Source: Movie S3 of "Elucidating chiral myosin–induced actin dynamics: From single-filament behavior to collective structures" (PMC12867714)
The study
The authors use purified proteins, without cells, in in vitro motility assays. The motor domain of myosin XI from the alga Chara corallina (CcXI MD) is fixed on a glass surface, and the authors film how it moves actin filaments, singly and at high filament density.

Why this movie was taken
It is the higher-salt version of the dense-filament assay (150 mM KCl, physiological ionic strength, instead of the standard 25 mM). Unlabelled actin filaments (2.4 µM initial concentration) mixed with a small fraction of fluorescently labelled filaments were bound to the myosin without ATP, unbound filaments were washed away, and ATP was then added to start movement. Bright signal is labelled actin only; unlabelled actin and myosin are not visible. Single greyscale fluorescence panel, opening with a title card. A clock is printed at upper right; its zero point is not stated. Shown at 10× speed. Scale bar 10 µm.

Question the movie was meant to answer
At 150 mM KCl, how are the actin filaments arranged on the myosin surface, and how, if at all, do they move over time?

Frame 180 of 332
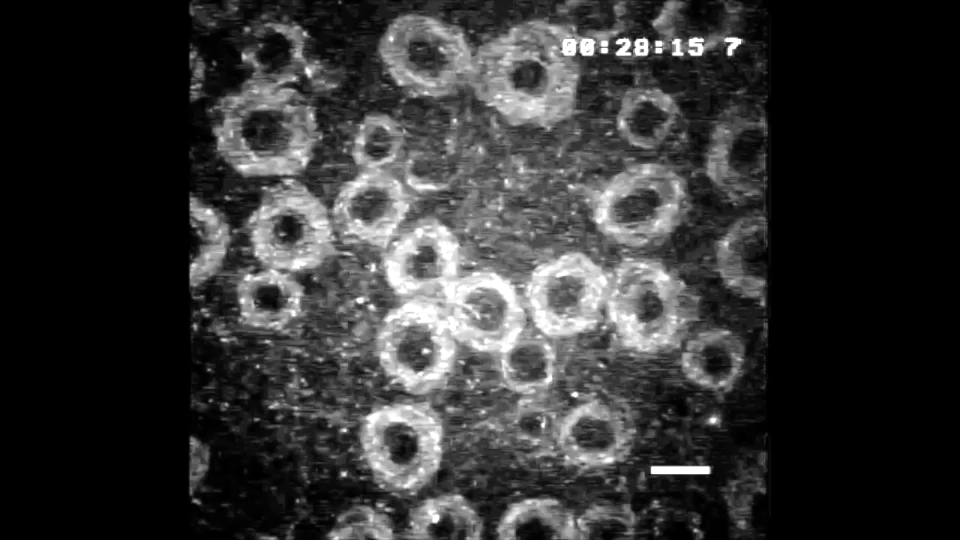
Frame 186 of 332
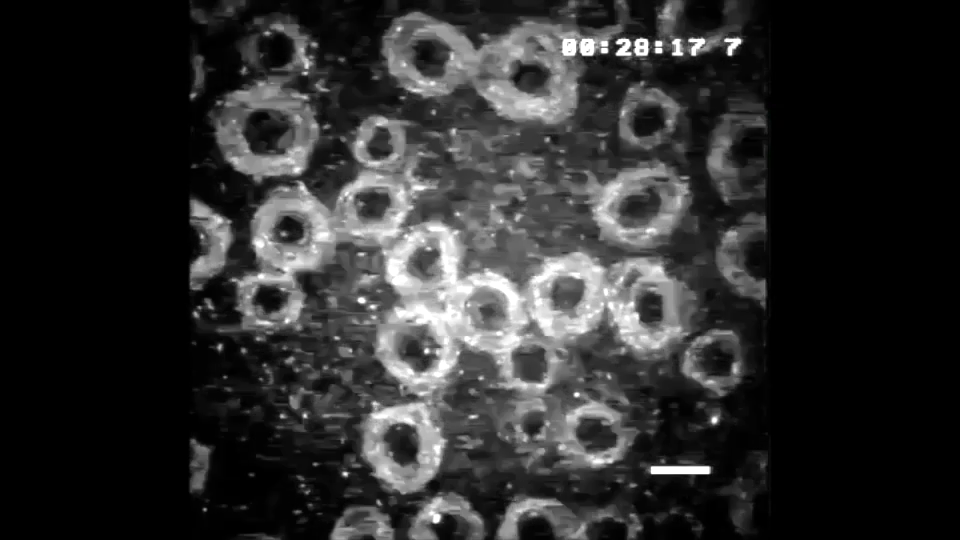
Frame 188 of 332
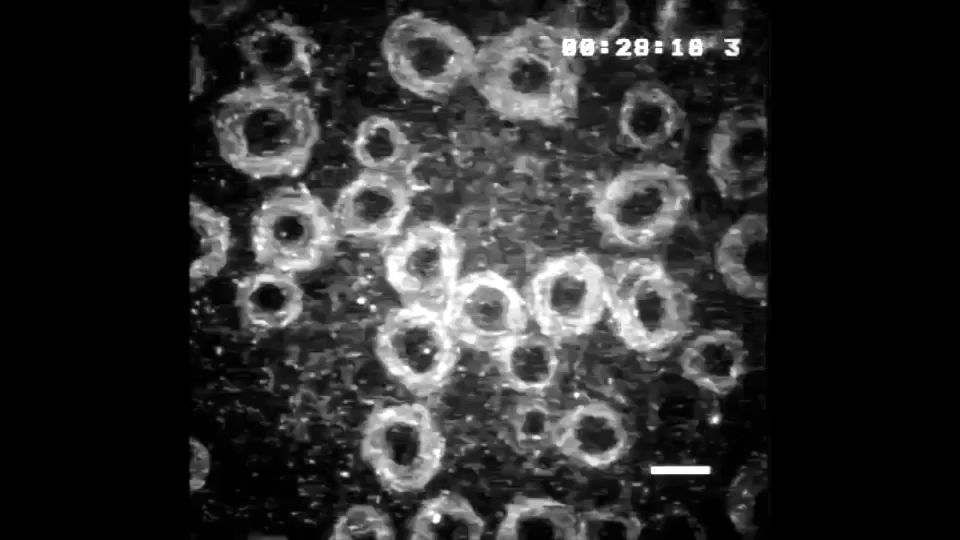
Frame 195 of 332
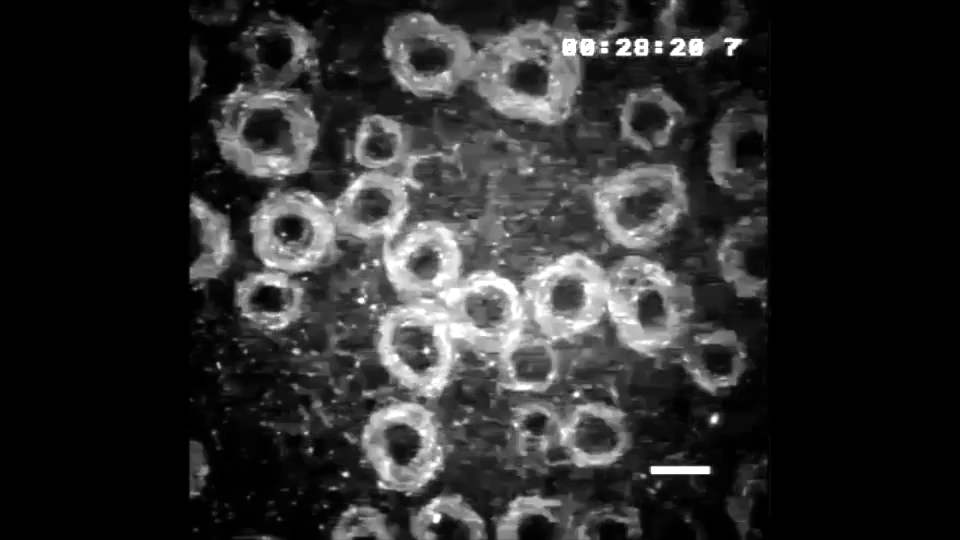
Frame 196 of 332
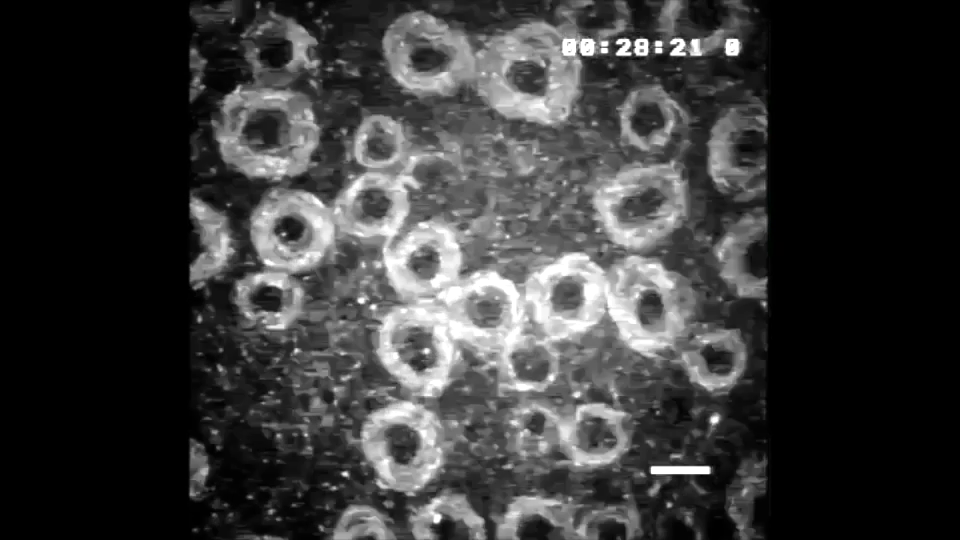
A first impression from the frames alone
Every ring turns clockwise, with no exception, at 150 mM KCl. Labelled actin travels clockwise (as displayed) around every whole ring, large or small, isolated or clustered, while ring centres stay fixed for about 50 s. Collision-driven swirls in known dense assays should have no preferred hand, so chance is a poor explanation for about twenty out of twenty. Inference: a chiral bias in the single motor stroke (sideways push, or filament twisting on the surface) is amplified into ring-scale handedness, and salt screening does not abolish it. The caption announces the direction; the lack of exceptions and the indifference to neighbours are the extra points.

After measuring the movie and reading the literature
All actin rings turn clockwise at physiological salt
On glass coated with an algal motor protein, all 20 whole actin rings measured in one field at physiological salt turn clockwise overall, as the authors already report, although some filaments inside a few rings run the opposite way.

The cause was not tested here: no movie changes the motor or the flow, and only one field exists at this salt. What follows separates what is seen from what is inferred.

The movie shows actin rings on a lawn of algal myosin at physiological salt. The first reader said every whole ring turns clockwise with no exception and blamed a chiral bias in the motor.

For whole rings this is right: 20 of 20 measured rings move clockwise on screen, at about 0.8-1.0 µm/s, in nearly every time window. Speed along the path is about equal at inner and outer radii, so filaments run in lanes and the ring is not a solid wheel. Background regions treated alike give no direction, and mixing in mirrored signal raises the counterclockwise score as it should. Isolated and touching rings share the hand. Centres are only roughly fixed, with two of nine displaced by about 2 µm on a crude measure.

For filaments, 'no exception' fails. In rings A, E and F long tracks run against the rest. Counterclockwise signal is about a quarter to a third in four rings and near the method's floor in fifteen. Two small rings, P and Q, also lose their clockwise peak at long time lags.

In other movies, 3 of 3 rings in S11 turn clockwise. At 25 mM salt (S2), 9 of 10 rings show a clockwise shift at the shortest interval; that peak vanishes at longer intervals, and I could not measure speed, so this is weaker support.

A motor-set hand is likely, mainly on the paper's evidence. Single filaments on this motor curve clockwise, while skeletal myosin II gives nearly straight paths. Simulated filaments close into rings only when given intrinsic curvature. Random collisions would give mixed hands. The off-axis stroke at the filament tip is the authors' inference by analogy; rigor structures do not explain it. The absolute hand depends on the viewing side, which pixels cannot verify.

None of this is new. The title card, legend, Results and Fig. 2 state clockwise rotation, and the Discussion contrasts it with unbiased fascin rings. Counter-movers are reported too: 11% of 140 filaments. I add a ring-by-ring count, and a weak hint that counter-movers gather in a few rings; three small rings with low shares speak against a size rule. Tracking single filaments in many rings would decide it. The score is low because the finding is the paper's own headline.

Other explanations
(1) Random symmetry breaking by collisions: predicts mixed hands, as the paper says of fascin rings on skeletal myosin II; contradicted by 20/20; <1%. (2) Flow or wash direction: can align early streaming, but a uniform flow does not by itself choose one hand for rings across a field, and S2 and S11 share the hand; flow direction was not varied, so this is inference; about 1%. (3) Chirality from the actin helix alone: paper's skeletal myosin II control is nearly straight; about 3%. (4) Mirror-inverted optics: could flip the absolute sign but not the uniformity; authors define clockwise from the objective side, not checkable from pixels. (5) Artefact or aliasing: excluded for S3 by background regions, mirrored-signal mixing and lag growth. (6) Neighbours copying a hand: isolated rings such as N and T turn the same way, and gear-like contact would favour opposite hands (inference); <1%.

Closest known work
Nearest: PMC12867714 (source, opened): same rings, salt, hand and mechanism. Left as new: only a ring-by-ring count and a tentative per-ring CCW share. PMC10374968 (opened, passages): myosin ID turns gliding actin filaments counterclockwise and myosin IC has no preference; same idea of a motor-set hand, but single filaments, no rings, and the viewing convention may differ. PMC10646037 (not opened, abstract in search): membrane-bound myosin IC rotates gliding filaments about their long axis. PMC5489493 (not opened, abstract): collective motion in dense actomyosin assays; no ring hand in the abstract shown. Fascin rings, dynein vortices, kinesin rings, FtsZ rings and Chara-extract rings are known here only through the source Discussion.

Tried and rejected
First cross-correlation summary clipped the true peak at ±0.8 µm; replaced by free peak fitting. S2 subsampled by two mixed duplicated frames and gave negative or near-zero fitted speeds (0.00 to -0.54) although shortest-lag peaks were clockwise or zero; unique frames still lose the peak at longer lags. Shift-and-sum speed for S2 found no moving peak, with CCW share 0.42-0.49, because slow changes dominated. So I give no S2 speed, no S2 CCW share and no salt effect on speed. S11's CCW shares (0.14, 0.19, 0.23) are energy shares, not filament counts. A centre-drift registration errored and was replaced by centroids.

